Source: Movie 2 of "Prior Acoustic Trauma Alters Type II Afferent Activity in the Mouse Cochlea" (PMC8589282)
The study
The authors use two-photon calcium imaging of excised mouse cochleas to ask how type II afferents, sparse sensory neurons whose dendrites run under the outer hair cells, and surrounding epithelial cells behave when outer hair cells are destroyed with a laser. They compare ages and prior noise exposure.

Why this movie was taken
Tac1-Cre drives the calcium sensor GCaMP6f (green, brighter when calcium rises) in type II afferents and, in the middle turn, in a scattered subset of epithelial cells, so both can be viewed together. This is a middle turn, probably prehearing (postnatal day 6-10), though the caption gives no age. Single panel. Images were acquired every 80 ms; playback is 20 times faster. Typical recordings have 30 s of baseline, an unimaged laser gap (median 8.4 s), then about 4.5 min more. "Ablation" appears top left just after the laser. No scale is given.

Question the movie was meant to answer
Does GCaMP6f fluorescence in neurons and epithelial cells change around a focal laser ablation, and if so where, when and for how long?

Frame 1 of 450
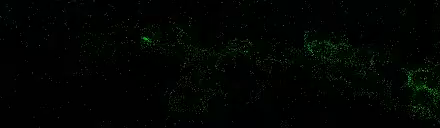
The tissue is a resting strip of the organ of Corti, where outer hair cells sit among supporting cells and type II afferent dendrites run in long spirals beneath them. Each type II neuron contacts many outer hair cells but, in other recordings, is only weakly excited by their glutamate release. ATP excites it strongly, which has led to the idea that it senses cochlear damage. Supporting cells also respond to ATP: in developing cochleas, purinergic receptors trigger calcium release from internal stores, and further ATP release plus gap junctions can spread the signal from cell to cell.

The laser will rupture outer hair cells at one spot, probably spilling ATP and other contents, to test which neighbours raise calcium, how far away and for how long.

No "Ablation" label is present, so this is baseline. GCaMP6f is faint across most of the strip, consistent with low resting calcium, with a few brighter patches toward one end and one small bright spot elsewhere. The broad patches are probably epithelial cells in the scattered Tac1-Cre subset; no continuous dendrite can be traced yet. One frame cannot separate higher calcium from higher sensor expression, and dark areas may hold cells lacking the sensor.

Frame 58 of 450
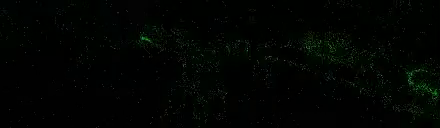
The strip stays at rest through this stretch of baseline, with no "Ablation" label yet. No epithelial cell or neurite shows a calcium rise that outlasts the flicker between frames, and nothing spreads from cell to cell. In other prehearing cochleas, inner supporting cells of Kölliker's organ spontaneously release ATP and trigger calcium waves. No such wave crosses the sensor-expressing cells here, so a later rise starting at the wound would be hard to put down to ongoing spontaneous activity.

Taken together, these baseline frames reveal anatomy that no single frame shows. A thin continuous line runs lengthwise past about eight cell widths between the middle of the strip and the brighter end. Another, nearer the other end, bends from a crosswise into a lengthwise course and reaches the compact bright spot. These are probably type II dendrites, which spiral for hundreds of microns toward the cochlear base [PMC6447598]. They glow dimly and steadily, as expected of quiet neurons. The brighter epithelial patches resolve into rounded cells with bright rims and dimmer centres, probably cytoplasm around nuclei that exclude GCaMP6f.

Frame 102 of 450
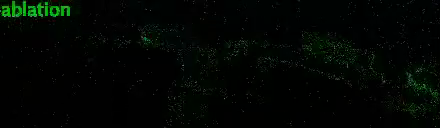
The tissue still looks uninjured although the "Ablation" label is on: every sensor-expressing cell sits at its resting level. The strip also stayed quiet up to this point, with the epithelial cells and the compact bright spot holding their places within the frame-to-frame flicker.

The simplest reading is that this image was taken just before the laser and the label came one frame early. Imaging stopped for several seconds around the laser, and in similar recordings the first images after the gap already showed a large responding area [PMC10899329], so a truly post-laser frame with no response anywhere would be surprising. If it is post-laser, nearby cells have not yet answered or lack the sensor. The outer hair cells that were targeted carry no GCaMP6f, so no wound can be located here.

The faint line between the middle of the strip and the brighter end recurs throughout this stretch as one continuous, slightly wavy process. It is probably the spiral part of a type II dendrite, and its calcium is unchanged.

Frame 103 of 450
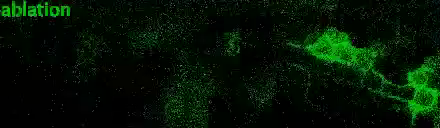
Nearly the whole strip has now responded to the injury. Two epithelial clusters toward one end light up most strongly, about sevenfold above rest, indicating a large rise in cytosolic calcium, most likely ATP from damaged cells acting on purinergic receptors. The dimmer patches rise by a similar proportion, so their faintness partly reflects a low starting signal, perhaps little sensor. A diffuse glow also appears. Damaged cochlear epithelium brightens weakly even without GCaMP [PMC10899329], so the glow and dim patches cannot be read as calcium alone.

The wound is probably in the middle of the strip, where a compact bright body stands in a dark gap. Fine lines that crossed this gap at rest are lost, as is the compact bright spot beyond it. The nearer cluster begins about three cell widths from that body and the farther one about eight.

Fine processes appear too: two run between the clusters, one leaves the second cluster crosswise, and one bends sharply between the wound and the first cluster. Some may be type II dendrites. Cells and processes appear together, after an unimaged gap, so their order is lost. Cells near the clusters did not shift sideways, but a focus change could explain some lost lines.

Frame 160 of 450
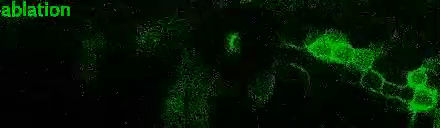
Calcium in most of the responding epithelial cells stays high: the cell bodies of both clusters lose little or none of their GCaMP6f signal. A single brief store release would usually fade, so continuing ATP exposure or calcium entry through the membrane probably sustains it. The fringe along one side of the first cluster already dims by about a third, and the diffuse glow begins to weaken. The dimmer patches creep up slightly, without a travelling front.

The compact body in the dark gap behaves differently. It nearly doubles in brightness soon after the laser, then begins to fade before this stretch ends, while narrowing into a crescent. That fits the core of the wound, where debris or neighbouring cells condense as they close around the damage, better than a slow calcium signal in an intact cell.

Between the clusters the strands outline a dark, cell-sized profile that was already faintly outlined at rest, so part of this lattice is cell borders. The separate curved line is an open process that turns sharply, and the stem and lower strand at the second cluster bend the same way. That shared bend fits type II fibres turning into their spiral course, but supporting-cell processes remain possible.

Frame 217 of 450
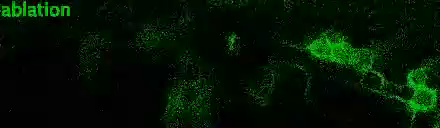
The responding epithelial cells are beginning to bring their calcium down, slowly and at different rates. In the first cluster, GCaMP6f dims gradually, including in the cell nearest the ring-like processes. In the second, one cell fades while its neighbour stays brighter. No wave enters the dimmer patches, which stay close to their earlier level.

Clearance by calcium pumps is probably starting to outpace release and entry, perhaps as ATP is degraded or diffuses away and receptors desensitize. Unequal decay between touching cells suggests each sets its own recovery, rather than strong coupling equalizing their calcium. Uniform bleaching would not explain this, though slight focus drift could contribute.

The bright core in the dark gap keeps fading and narrowing, faster than the clusters, as expected if it is condensing wound material and not a cell recovering calcium. The lower strand at the second cluster holds its level while the cells beside it decline. It and the curved line could be type II dendrites, which raise calcium after outer hair cell ablation in other recordings, typically decaying over 40-50 s [PMC10899329], but neither can be identified by label here.

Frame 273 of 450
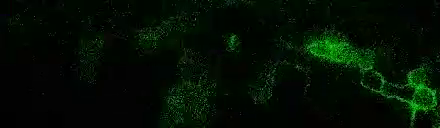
Recovery in the responding epithelium is interrupted in one cell. The upper cell of the second cluster, which had been fading, brightens again by about a tenth and then falls steadily below its earlier level. The lower cell touching it only declines. A second pulse of calcium release or entry in one cell probably explains this. It supports separate control of calcium in neighbouring cells, and neither bleaching nor a shift of the whole tissue would brighten one cell alone.

Elsewhere calcium is still being cleared. The first cluster now dims clearly, most in its tapered end beside the ring, which loses about a fifth of its signal while the main body loses less. The core of the wound continues to fade, and the dimmer patches and diffuse glow also slip downward, so the whole responding area is subsiding at different rates.

The lower strand joining the second cluster does not follow. It keeps its GCaMP6f signal, while the upper strand fades slightly, so the two are probably different structures. Calcium may be held in the lower strand, or it may simply lie in good focus. No wave spreads, and no process can be identified with certainty as a type II dendrite.

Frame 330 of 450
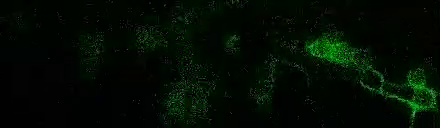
The responding epithelial cells keep moving toward rest. In the first cluster the narrow end next to the ring loses GCaMP6f signal fastest, falling to less than half of its early post-laser level, while the main body dims gradually and remains the brightest structure. Both cells of the second cluster also fade, leaving the lower one as a rim around a dim centre, probably cytoplasm around its nucleus. Pumps are likely outpacing a weakening source of calcium, such as dispersing ATP, but the slow pace suggests that some entry or release continues. Bleaching could add to so broad a decline, though it cannot be its only cause.

The lower strand shows why: it holds its signal as the cells and the upper strand fade. Persistent calcium there remains possible, and the two strands continue to part company. The core of the wound weakens gradually throughout, and the dimmer patches drift down a little. The curved line near the wound is also fading, but stays visible as an open, bent process. If it is a type II dendrite, its calcium is coming down with the epithelium. No new wave appears.

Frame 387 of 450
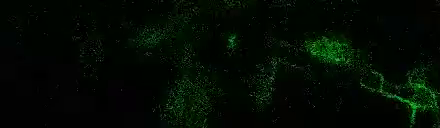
One epithelial cell raises its calcium again while the rest go on recovering. The upper cell of the second cluster, still fading at first, brightens by about a third, holds briefly, then drops quickly below where it began. A fainter rise appears at nearly the same time on the far side of the lower cell, which itself does not brighten. Two separate sites rising together suggests a shared late trigger, perhaps renewed ATP release, acting only on cells able to respond. The neighbouring ring and strands do not change, so a focus shift is unlikely. In other work such delayed responses were absent from prehearing cochleas [PMC10899329], so this rebound needs caution.

The first cluster's main body loses roughly a fifth to a third of its remaining GCaMP6f signal, and its tapered end comes close to its resting level. The lower cell stays brighter along its edge. By now the elevation has outlasted about four-fifths of the post-laser record.

The lower strand keeps its signal and the stem nearly does, as the cell bodies dim. The wound core changes little, and the patch farthest from the clusters declines toward rest. Strand and stem may be a type II neurite, but their identity is unproven.

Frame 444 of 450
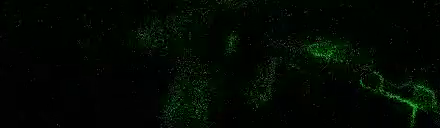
The first cluster moves nearer to rest, now clearly losing GCaMP6f signal from its main body. The half facing the ring falls by about half, faster in the second part of the interval, while the far half declines more evenly and keeps more signal. The tapered end faded earlier, so recovery continues in the same direction, from the ring side toward the side nearer the probable wound. Neighbouring cells probably clear calcium in turn, perhaps because the damage signal lingers longest close to its source.

In the second cluster, the upper cell completes its fall after the rebound and drops slightly below its resting brightness early on, while the lower one persists as a dimmer rim. The ring, lower strand and stem stay distinct, and the strand shows no loss. Uniform bleaching therefore cannot explain the decline. Slow tissue movement in depth, sharpening thin rims while defocusing cell bodies, remains possible, although the cells have hardly shifted sideways.

The patch farthest from the clusters returns almost to its resting level, while the column-like patches decline only slightly. Strand and stem could be a type II neurite holding calcium, but nothing labels them as neuronal.

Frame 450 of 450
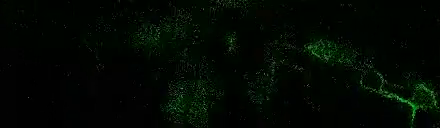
The responding epithelial cells did not visibly change over this last short stretch, so the recording ends with their recovery incomplete. The far part of the first cluster keeps about a third of its early rise, the part facing the ring only about an eighth. In the second cluster the upper cell is back at rest or slightly below, the lower cell keeps its rim, and the lower strand and stem stay bright.

Overall, damage raised the signal across most of the strip during the unimaged gap. It then subsided slowly and unevenly with no travelling front, except that one cell brightened again twice. ATP from damaged cells, sustained by continued release or membrane entry, is a plausible cause but is not tested, and depth drift could shape part of the decline. The far patch has returned to rest while the column-like patches keep over half of their rise. The diffuse glow may include fluorescence that does not come from GCaMP, as in damaged tissue lacking the sensor. The strand and stem brightened strongly at the laser step and have the bend expected of a type II fibre, so a neuronal response is suggested but not proven.

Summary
Type II dendrites run beneath outer hair cells, among supporting cells. In other work, ATP excites both, and damaged epithelium also brightens weakly without GCaMP [PMC10899329].

Sensor-expressing cells stayed quiet through baseline (frames 1-101); taken together, these frames show dim, continuous, dendrite-like lines. Frame 102 carries the label but looks pre-laser. At 103 nearly the whole strip was brighter: two epithelial clusters most strongly (about sevenfold), with fine processes, dimmer patches and a diffuse glow. ATP is a plausible trigger, but was not tested. A compact body in a dark mid-strip gap, probably the wound core, brightened until about 130, then narrowed and faded. The clusters stayed high to about 160, then declined unevenly and had not fully recovered at 450. One cell rebrightened twice (about 210-232 and 342-360). The dimmer patches also declined; the farthest was back at rest by about 440. No travelling front was seen. A strand stayed bright throughout.

The playback rate is not given. At 30 frames per second each frame is about 0.7 s, so baseline is 68 s and the post-laser record 3.9 min. If baseline was the usual 30 s, each frame is about 0.3 s and the post-laser record about 1.7 min.

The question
Largely yes for epithelium. Fluorescence rises across the laser step (102 to 103) on both sides of the probable wound, mid-strip. The nearer cluster starts about three cell widths from its core and the farther one about eight. The rise outlasts most of the record (217, 387, 450). Onset and spread fall in the unimaged gap. The clusters probably report calcium; the glow and dimmer patches may include non-GCaMP fluorescence. The steady strand argues against uniform bleaching, and right-place cell outlines argue against sideways movement, but depth drift remains possible.

For neurons, probably. The bent line near the wound and the stem with its strand brighten strongly at the step. The first then fades with the epithelium, while the strand does not. Their course suits type II fibres, but no marker confirms it.

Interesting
1. The process near the wound and the stem-strand bend the same way from a crosswise to a lengthwise course (103-140, 400-450), as does a baseline line beyond the wound. Type II fibres spiral toward the cochlear base [PMC6447598], so a shared turn favours neurites. The strand's unfading signal contrasts with the 40-50 s decay reported for type II responses [PMC10899329]; lasting calcium load or different focus could explain it. Moderate confidence in the geometry, low in persistent calcium. Test: peripherin labelling and z-stacks with a calcium-independent marker.

2. The upper cell of the second cluster rebrightens twice; the second time a site on the far side of its neighbour rises too, while the cell between them does not (about 342-365). Repeated ATP release or internal calcium oscillation could do this. Delayed responses were reported absent before hearing [PMC10899329], so the animal's age matters. High confidence in the rebound, low in its cause. Test: repeat with purinergic or gap-junction blockers at a known age.

3. Lines crossing the dark gap, and a compact bright spot beyond it, are clear at baseline but gone from 103. The laser may have cut or destroyed dendrites there, or that side may have moved out of focus while the other stayed sharp. Low to moderate confidence. Test: structural z-stacks before and after, with the target marked and a sham exposure.

